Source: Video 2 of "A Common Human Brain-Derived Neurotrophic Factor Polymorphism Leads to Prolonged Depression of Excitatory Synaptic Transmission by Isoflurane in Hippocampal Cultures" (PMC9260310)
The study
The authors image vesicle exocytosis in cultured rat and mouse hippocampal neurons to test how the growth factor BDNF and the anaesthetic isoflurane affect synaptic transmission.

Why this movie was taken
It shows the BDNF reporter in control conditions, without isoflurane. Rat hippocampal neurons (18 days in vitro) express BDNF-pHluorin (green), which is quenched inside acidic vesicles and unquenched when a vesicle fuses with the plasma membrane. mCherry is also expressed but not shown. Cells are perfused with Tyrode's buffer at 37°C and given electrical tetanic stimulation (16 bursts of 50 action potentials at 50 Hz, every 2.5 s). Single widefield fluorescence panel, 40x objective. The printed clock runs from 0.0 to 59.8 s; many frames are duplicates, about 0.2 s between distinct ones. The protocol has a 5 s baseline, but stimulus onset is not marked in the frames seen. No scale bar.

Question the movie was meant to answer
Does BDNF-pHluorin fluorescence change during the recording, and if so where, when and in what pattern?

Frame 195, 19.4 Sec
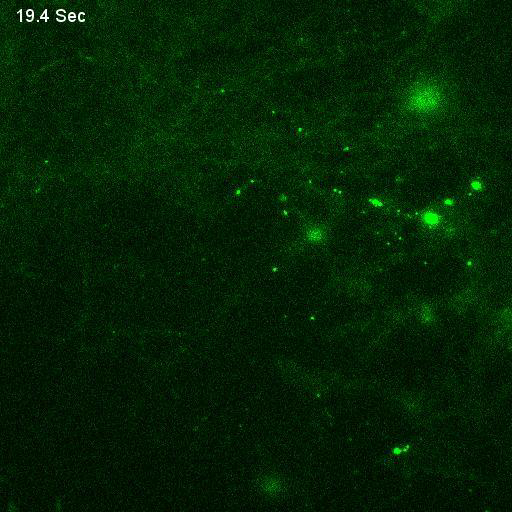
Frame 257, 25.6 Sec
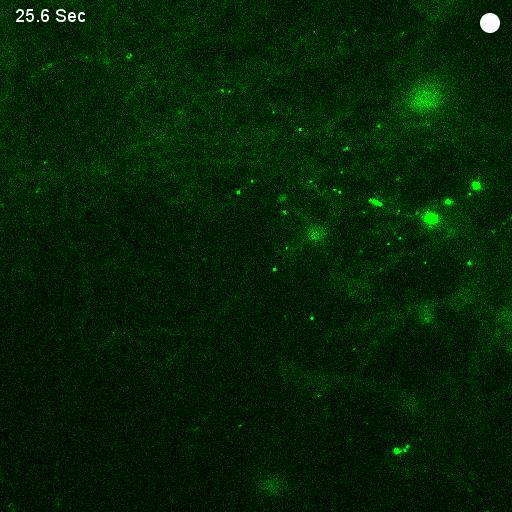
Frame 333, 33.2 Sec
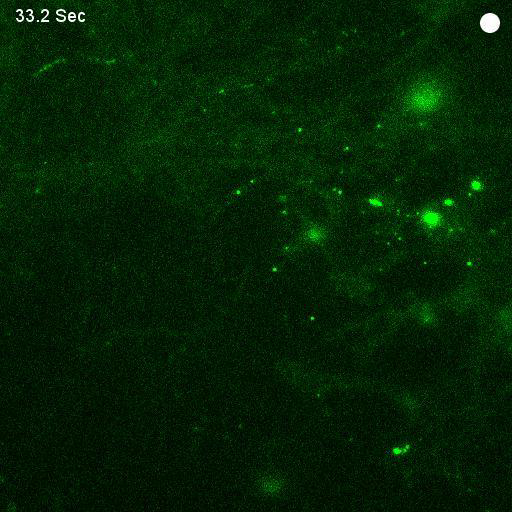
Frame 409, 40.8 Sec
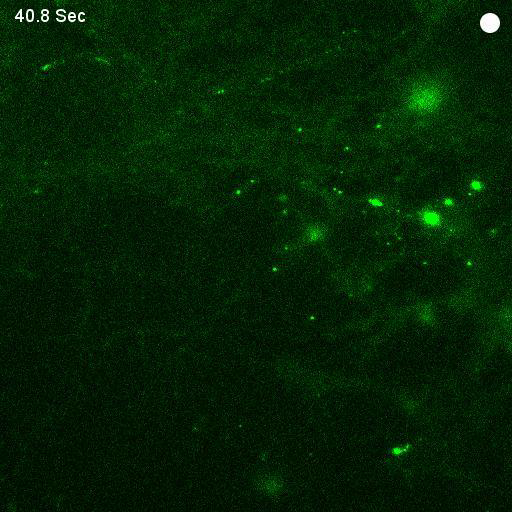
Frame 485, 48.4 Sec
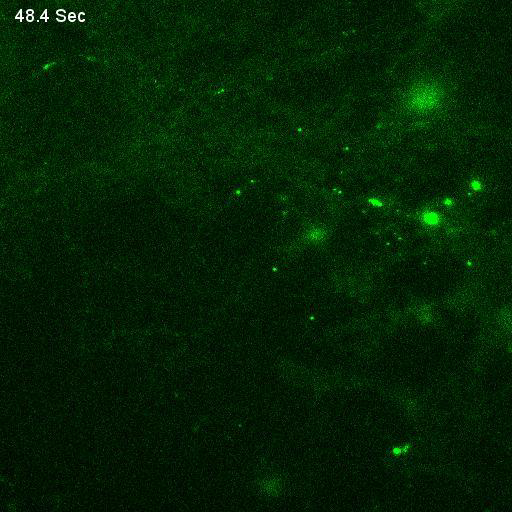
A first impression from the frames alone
Travelling lit compartments become visible only after stimulation has begun, then stay bright and mobile to the end. The upper neurites carry no obvious moving lit beads in the 5 s baseline or the first bursts. One starts travelling at about 13.5 s. By 24–33 s several move in both directions, and traffic continues 16 s after the train. A BDNF-pHluorin vesicle in transit should be acidic and dark. Long-lived visible carriers therefore suggest compartments that have lost or never gained acidity: endosomes with recaptured reporter, vesicles that opened and resealed without reacidifying, or a stimulus-evoked rise in vesicle pH. The delay after the first burst fits retrieval followed by transport, but chance arrival of poorly acidified carriers during a short baseline could look the same. Many release signals halve within about 2 s, so carriers that stay lit for tens of seconds may be a separate pH population.

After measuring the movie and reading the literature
One BDNF carrier flashes, then travels still lit
In one thin nerve fibre, BDNF beads were already moving faintly before stimulation, but the fibre brightened about threefold during the electrical bursts, and 1 of 19 tracked moving beads clearly flashed in place and then travelled on still lit, as if it had opened and closed without turning acidic again.

The tests that would settle this cannot be run: there is no acid or ammonium pulse during travel, no marker, and no long unstimulated recording. What follows is one neurite in one movie.

The reporter should be dark inside an acidic BDNF vesicle, so a travelling lit bead needs explaining. The first reader was right that such beads exist and persist, and wrong that they begin only after stimulation. A kymograph shows tracks from the first frame. One of the 19 tracked movers is present at 0.0 s and is as bright as many later ones; a fainter bead also runs right in the baseline. Track starts do not clearly increase: 2 in the first 10 s, 17 in the next 50 s.

Something does change. The neurite's light is flat before the train, climbs from the second burst, reaches about three times baseline by 30 s and remains there 16 s after the train, while lines beside it do not rise. Light in moving beads rises about fourfold at 12.5-15 s. The five brightest of 19 movers all start after 20 s. Away from fixed puncta, 8 tracks brighten, 10 dim and 1 is level, so they are not generally fading as prompt re-acidification would predict.

One carrier shows why a bead might be lit. At 14.2-14.4 s a spot with no fixed punctum nearby flashes about fivefold, settles, and walks off leaving nothing behind; it stays lit for all 88 frames of its run, 29 at first and 33 at the end. The simplest reading is that it opened, lost some contents, closed and travelled without re-acidifying. That is inference. The flash starts 0.7 s after a burst ends, its link to a dim bead seen earlier is broken, and a rise into focus is not fully excluded. A second candidate leaves a stationary part behind, so which object brightened is undecided. The other 17 were not seen to flash first. For the traffic as a whole, poorly acidified carriers already in transit are about as likely as resealed vesicles, and recaptured reporter in endosomes remains open.

The paper counts steps in fixed regions; its text passages, Figures 3 and 7 and supplement text do not show this. The nearest paper opened already names vesicles that reseal but fail to re-acidify as a rare class in hippocampal neurons, and fly vesicles travel after exocytosis. What is left as new is one BDNF carrier linking the two. The vGlut movie shows no travelling lit beads, but uses another reporter.

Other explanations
1. Endosomes with recaptured BDNF-pHluorin: about 0.2 for the traffic as a whole. For: delay, both directions, no general dimming. Against for A: it leaves within about 1 s of its flash.
2. Poorly acidified carriers already in the traffic: about 0.35 as the main source. For: movers in baseline, one as bright as many later ones; no clear rise in track starts. Against: the flat baseline and threefold rise, and that the 5 brightest movers all start after 20 s.
3. Surface deposits of undispersed cargo: about 0.05 for movers; plausible for fixed sites. Against: directed runs over 50 px at 4-5 px/s.
4. Stimulus-evoked pH rise in all vesicles: about 0.07. Against: brightening is staggered; sites s=139 and s=175 barely change through 20 s.
5. Focus, drift, bleaching, display scaling: <0.03. A bead rising into focus at s=183 could mimic A's flash; the overshoot and settling argue against it but do not exclude it.

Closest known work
Nearest: PMC5814729 (opened). NPY-pHluorin in hippocampal neurons; persistent events are 'stable deposits of cargo at the cell surface or (rarely) vesicles that reseal but fail to re-acidify rapidly', citing de Wit 2009 (not opened). Same: the class proposed for carrier A. Left as new: BDNF, and one such vesicle seen leaving its site along a neurite.
PMC13202839 (opened): fly vesicles labelled through the fusion pore are later transported both ways. Differs: dye label, about 1 h, vesicle not followed through opening.
PMC4341531 (opened): moving and stationary dense-core vesicles both fuse under electrical stimulation. Differs: travel after fusion not described in passages read.
PMC6187028 (opened): same train; flash ends by release or by closure and re-acidification.
PMC7447270 (opened): BDNF-pHluorin fusion events in kymographs; no lit travel in passages read.
PMC2714402 (tried, not open): kiss-and-run in hippocampal neurons by title; content unchecked, may overlap.

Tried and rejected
'No moving lit beads in baseline': rejected. 'More carriers after stimulation': not established. 'Later carriers are all brighter': rejected, only 5 of 19 exceed 34. Several neurites: not found. Locking of the whole-neurite signal to bursts: no clear peak. Automatic onset list mixes in movers crossing fixed puncta; not used as a fusion count. Carrier C crosses a bright patch, so its gain cannot be assigned. The earlier statement that A follows through from the dim bead at s=174, and the count of two clean sequences, are withdrawn: one clean, one ambiguous. A check script failed at the image edge, rerun in a check. No scale bar, so no micrometres.

